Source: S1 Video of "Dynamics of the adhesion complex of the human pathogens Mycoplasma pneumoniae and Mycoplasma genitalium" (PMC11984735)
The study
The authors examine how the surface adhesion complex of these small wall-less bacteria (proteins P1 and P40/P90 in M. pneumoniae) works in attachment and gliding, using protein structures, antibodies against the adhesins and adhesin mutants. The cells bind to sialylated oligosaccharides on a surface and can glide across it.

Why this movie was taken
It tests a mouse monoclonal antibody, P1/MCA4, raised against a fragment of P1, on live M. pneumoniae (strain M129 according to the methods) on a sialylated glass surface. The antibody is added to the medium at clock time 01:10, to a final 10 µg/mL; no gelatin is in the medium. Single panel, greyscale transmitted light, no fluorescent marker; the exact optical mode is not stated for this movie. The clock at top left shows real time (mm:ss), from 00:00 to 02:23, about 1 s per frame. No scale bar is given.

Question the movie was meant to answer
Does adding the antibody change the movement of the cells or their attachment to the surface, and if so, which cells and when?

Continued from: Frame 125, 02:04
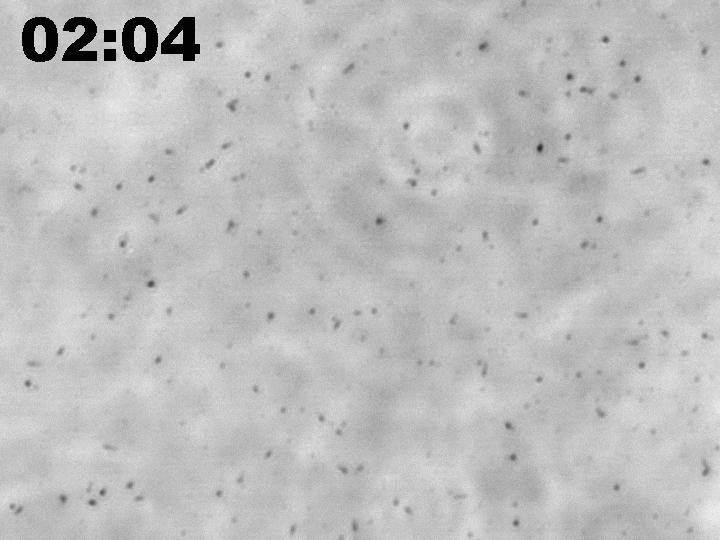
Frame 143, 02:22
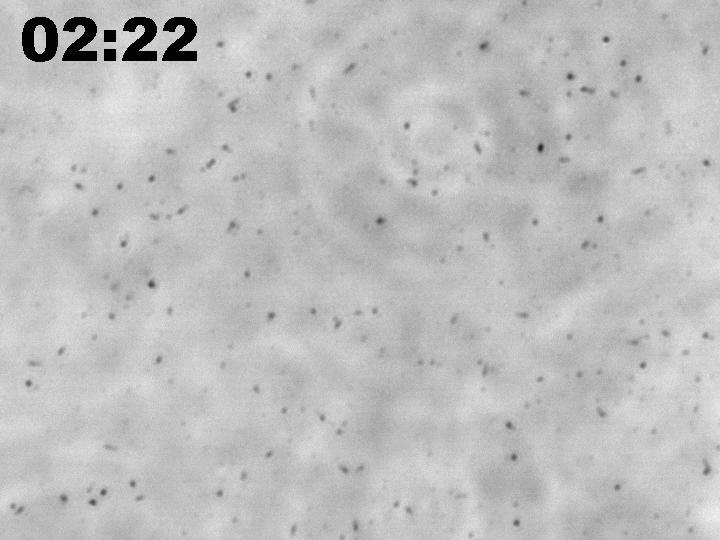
With antibody present for 72 s, the population has settled: directed gliding has essentially ceased and detachment has slowed. Well over a hundred cells still hold their places across 18 s, while a few shift by less than a cell length. Of about 145 sharp cells that were stationary at 01:10, roughly 140 are still in place. This sustained grip argues against P1/MCA4 stripping every bond, and fits long-lived attachments being spared while cycling cells slow and are mostly lost.

One small body appears at about 02:13 beside an elongated cell in the upper left and stays through 02:22. It may have landed, which would mean capture is not completely blocked, or emerged from behind its neighbour. A blurred body near a dark cell left of mid-field, first clear at 02:22, is too brief to count as attached.

Overall, the antibody mainly affects moving cells, slowing them within about 3 s and releasing them over tens of seconds. A jammed binding-release cycle, blocked rebinding, or both could do this; the movie does not show antibody occupancy.

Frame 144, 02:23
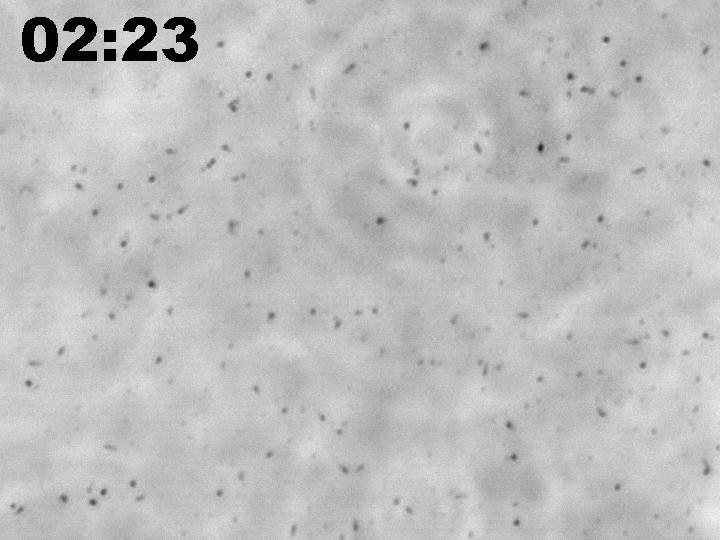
The surviving cells keep their grip 73 s after antibody addition, and the only clear movement is among loosely held or unattached bodies. The blurred body near the dark cell left of mid-field shifts by more than a cell length in one second while its faint neighbours stay put. That is faster than the baseline gliders, about half a cell length per second, so it is probably drifting just above the glass rather than gliding; it was not a landing. A second blurred body, right of centre, moves away from an anchored cell by about a cell length, probably also unattached.

The loosely tethered cell in the left half changes outline without travelling, as if rocking on remaining contacts, although an overlapping partner could do the same. One second is too short to test for slow gliding, but the anchored cells still hold. The movie thus ends with the antibody's effect falling mainly on moving cells; whether it jams the cycle or blocks rebinding is inferred, not shown directly.

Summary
*M. pneumoniae* grips sialylated sugars through P1 and P40/P90 complexes. From other work, gliding requires these complexes to bind, pull and release repeatedly, and the sugar pocket lies in P40/P90 rather than P1 [PMC7560827]. Until 01:09, most cells stayed anchored while a minority (about 10–20 at a time) glided independently at nearly half a cell length per second, turned, and passed neighbours without dragging them. Attachment was also an exchange: single cells were lost throughout, and a few probably landed (00:10, 00:27, 00:36).

At 01:09 the moving background of suspended cells abruptly stills, probably as medium carrying P1/MCA4 comes in. The gliders then slow nearly together to about a third of their speed by 01:13. They creep or stall while attached, and let go one by one: of thirteen followed, six are gone by 01:28, ten by 01:46 and twelve by 02:04. Of about 145 sharp stationary cells, roughly 140 are still in place at the end. The two exceptions at 01:11, including one of the lower close pair, coincide with the addition itself.

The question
Yes: antibody addition is followed by loss of both movement and attachment, almost entirely among moving cells. Gliding is steady to 01:09, slow by 01:13, nearly absent by 01:46 and essentially absent at 02:04–02:23. Gliders detach mainly between 01:21 and 02:04. Anchored cells are lost no faster than before the addition.

The movie answers clearly which cells respond and when. It does not include addition of buffer or an unrelated antibody, and the medium changed at the same moment, so a contribution from the exchange cannot be excluded. Antibody binding is not visible. Other work makes a direct effect plausible: anti-P1 monoclonals slow gliders and eventually remove them [PMC4923136]. Free sialyllactose likewise slows, stops or releases gliders but does not release non-gliding cells [PMC8498583].

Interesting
1. Gliders slow within about 3 s but detach 10–55 s later. Jammed complexes may act as a brake before too few working bonds remain, or rebinding may fail progressively. In the related *M. genitalium* complex, open and closed states correspond to binding and release [PMC10659161], so an antibody could hold such a cycle without covering the pocket. Confidence is high for the order, because the same cells were followed through it, and low for the mechanism. Track speed and fate across antibody doses, comparing whole antibody with Fab to test crosslinking, and with a buffer exchange.

2. Anchored and gliding cells coexist before antibody, and nearly all anchored cells survive it. They may hold long-lived bonds that rarely open, or use contacts the antibody cannot reach. Confidence is high for the two behaviours, low for the cause. Label the antibody to see whether survivors bind it.

3. Probable landings occur before antibody, whereas afterwards only one lasting arrival (about 02:13) is a candidate, and it could have emerged from behind a neighbour. Suspended cells largely vanished at 01:09, so fewer landings are expected even without any block of capture. Confidence that P1/MCA4 hinders first capture is therefore very low. Flow fresh cells, with or without antibody pretreatment, over clean sialylated glass and count lasting landings.

